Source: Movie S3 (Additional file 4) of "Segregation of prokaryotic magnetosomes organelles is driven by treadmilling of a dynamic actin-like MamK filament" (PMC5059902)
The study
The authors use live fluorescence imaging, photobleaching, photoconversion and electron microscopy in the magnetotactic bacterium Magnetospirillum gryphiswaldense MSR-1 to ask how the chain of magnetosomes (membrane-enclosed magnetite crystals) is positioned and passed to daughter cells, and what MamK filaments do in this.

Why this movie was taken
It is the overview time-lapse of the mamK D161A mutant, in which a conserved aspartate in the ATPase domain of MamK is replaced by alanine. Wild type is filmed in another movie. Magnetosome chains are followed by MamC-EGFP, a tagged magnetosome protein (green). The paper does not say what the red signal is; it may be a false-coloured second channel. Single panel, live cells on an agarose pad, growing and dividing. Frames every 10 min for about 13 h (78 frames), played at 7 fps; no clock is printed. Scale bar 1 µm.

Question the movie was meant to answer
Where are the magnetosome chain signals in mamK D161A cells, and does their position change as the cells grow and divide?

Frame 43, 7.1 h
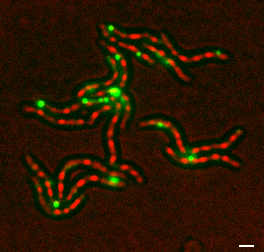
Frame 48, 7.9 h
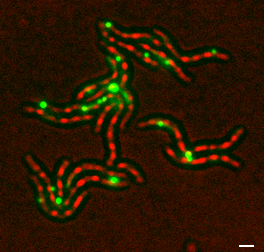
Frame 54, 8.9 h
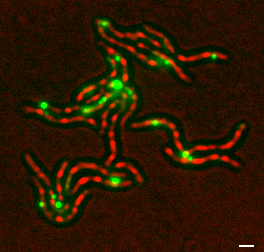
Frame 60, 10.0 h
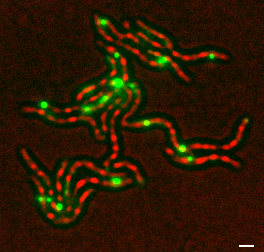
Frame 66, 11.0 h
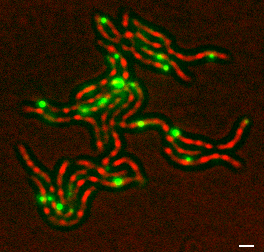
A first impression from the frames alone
One MamC cluster shuttles between refractile granules, then jumps to a pole and stays there. Seen: the focus condenses and moves inward by about 0.5 µm at 6.6-6.9 h, goes back and forth at 7.1-8.3 h, and lies about 0.8 µm nearer the pole at 8.4 h. By 10.5 h a focus caps that pole, while nearby polar foci only creep with their tips. Known from the notes: ATPase-dead MamK in AMB-1 leaves both static and mobile magnetosomes. Inference: this cluster may have come off its filament and be diffusing in a compartment bounded by granules and the pole, so the mutant would hold two populations, tethered and free. Alternating foci at different depths could look the same.

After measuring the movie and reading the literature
One magnetosome cluster roams, then settles near pole
In a bacterium whose MamK filaments are frozen by mutation, one cluster of magnetic organelles wanders back and forth, slips past a granule to the end of the cell and probably stays, while most other clusters hardly move; the paper already mentions such random movement, citing this movie.

The mutant mamK D161A makes MamK filaments that do not turn over, and the paper's message is that magnetosome chains then stay put. The first reader noticed one cluster that does not. Whether it has left its filament cannot be tested here: no filament label, no z-stacks.

The movement is real, in one cell. From 6.6 to 8.3 h a single MamC spot wanders by up to 0.46 µm between frames, while granules and image registration stay nearly still. Its rms step is 0.30 µm; 21 of 23 other tracks, broken ones included, have 0.03-0.17 µm. Two move as much: a focus near the right-hand tip, where rolling of the cell may contribute, and a four-point track of doubtful linking. Two fixed clusters alternating in focus are unlikely: positions are graded and the vacated site is dark. At 8.4 h the cluster moves 0.83 µm along the axis; the interior loses 5,016 units of light and the polar zone gains 4,321, with the neighbour unchanged.

Two parts of the description need changing. Granules do not fence the cluster in: it passes the distal one. And there is no later jump to the pole: it lies 8 px beyond that granule at 8.4 h and 9 px at 10.3 h, when the tip itself shifts, granules included. Between 8.5 and 10.2 h it is blurred and overlaps a neighbour, and it reappears about half brighter, so identity there is inferred.

Mean squared displacement is flat from 10 to 20 min and successive steps are anticorrelated, so frames resemble independent draws of a confined position, not an oscillation. Against strict confinement, displacement rises again at 40 min; against a purely axial path, sideways steps reach 0.30 µm. The cluster also brightened without slowing. A weakly held or free cluster in a restricted zone explains this best, at about 60%.

The other two movies do not repeat it (0 of 2), though faint early foci in Movie S2 cannot be scored.

The source paper already says that 'late and random displacement' occurs in a minor fraction of these cells, citing this movie; its averaged plots hide it. Taoka and colleagues report static and mobile magnetosomes within single AMB-1 cells carrying MamK D161A. What remains is one trajectory: one granule passage and probable polar retention. One cell cannot say whether this contributes to the 37% of chains found polar.

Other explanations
1. Two fixed clusters alternating in depth (about 6%). Against: graded positions (136, 138, 142, 145 px); no second peak after subtracting the fit (residual 30-47 on background 19-22). A defocused cloud was detected when present (polar zone 46.5 at f50 to 76.5 at f52). For: the highest residual (47) is at f46, where the focus is dimmest, so some defocus occurs. A very defocused second cluster cannot be excluded.

2. Rolling of the helical cell (about 8% as main cause). Accounts for some sideways steps (rms 0.15 µm) and perhaps part of the right-tip focus; does not explain axial rms 0.35 µm with still granules, nor the passage of one.

3. Drift, focus failure, duplicates (below 2%): checks.

4. Loss of one cluster and new synthesis at the pole: below 5% for f50-51 because of the light budget; about 20% for f51-63, where overlap and the higher final intensity leave it open.

5. Attraction to the neighbour's cluster, about 11 px away at f51: untested, cannot be separated from diffusion.

6. Movement while still tethered, for example carried by a moving filament: untested; D161A filaments are reported static in this paper, which speaks against it.

7. f62-63 as cluster motion: rejected as main cause, granules move with it.

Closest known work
PMC5059902 (source; opened): reports late random displacement in a minor fraction of D161A cells, citing this movie. Lacks the single trajectory and any count.

PMC5550748 (Taoka 2017, AMB-1; opened): nearest outside paper. MamK E143A and D161A cells contain static and dynamic magnetosomes that attach to and leave the long axis; without MamK, D is 0.02-0.1 µm2/min and falls with brightness. Same: mixed population, loose tether. Differs: AMB-1, 1-min frames; no granule passage or polar settling in the parts read.

PMC13170167 (opened by keyword): McaA/McaB and MamK in AMB-1; no matching motion in the passages returned.

PMC3307741, PMC10653835, PMC9512821: search entries only, not opened.

Left as new: one MSR-1 trajectory, with 1 granule passage and probable polar retention.

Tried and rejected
Drift and duplicate frames: excluded. Two fixed clusters: no second focus. Granule-bounded compartment: rejected. Separate polar jump at 10.5 h: mostly tip movement. First control set of unbroken tracks only: biased towards slow foci, replaced by all tracks with at least 4 points. Intensity matching over f50-66: not usable because of overlap, saturation and rising green; the f50-51 zone budget is usable. Automatic steps in Movies S1 and S2 (up to 0.52 µm): the frame-by-frame sheet shows extended or splitting chains where peaks switch, so these are not counted as mobility. Search on granule confinement: nothing matching.

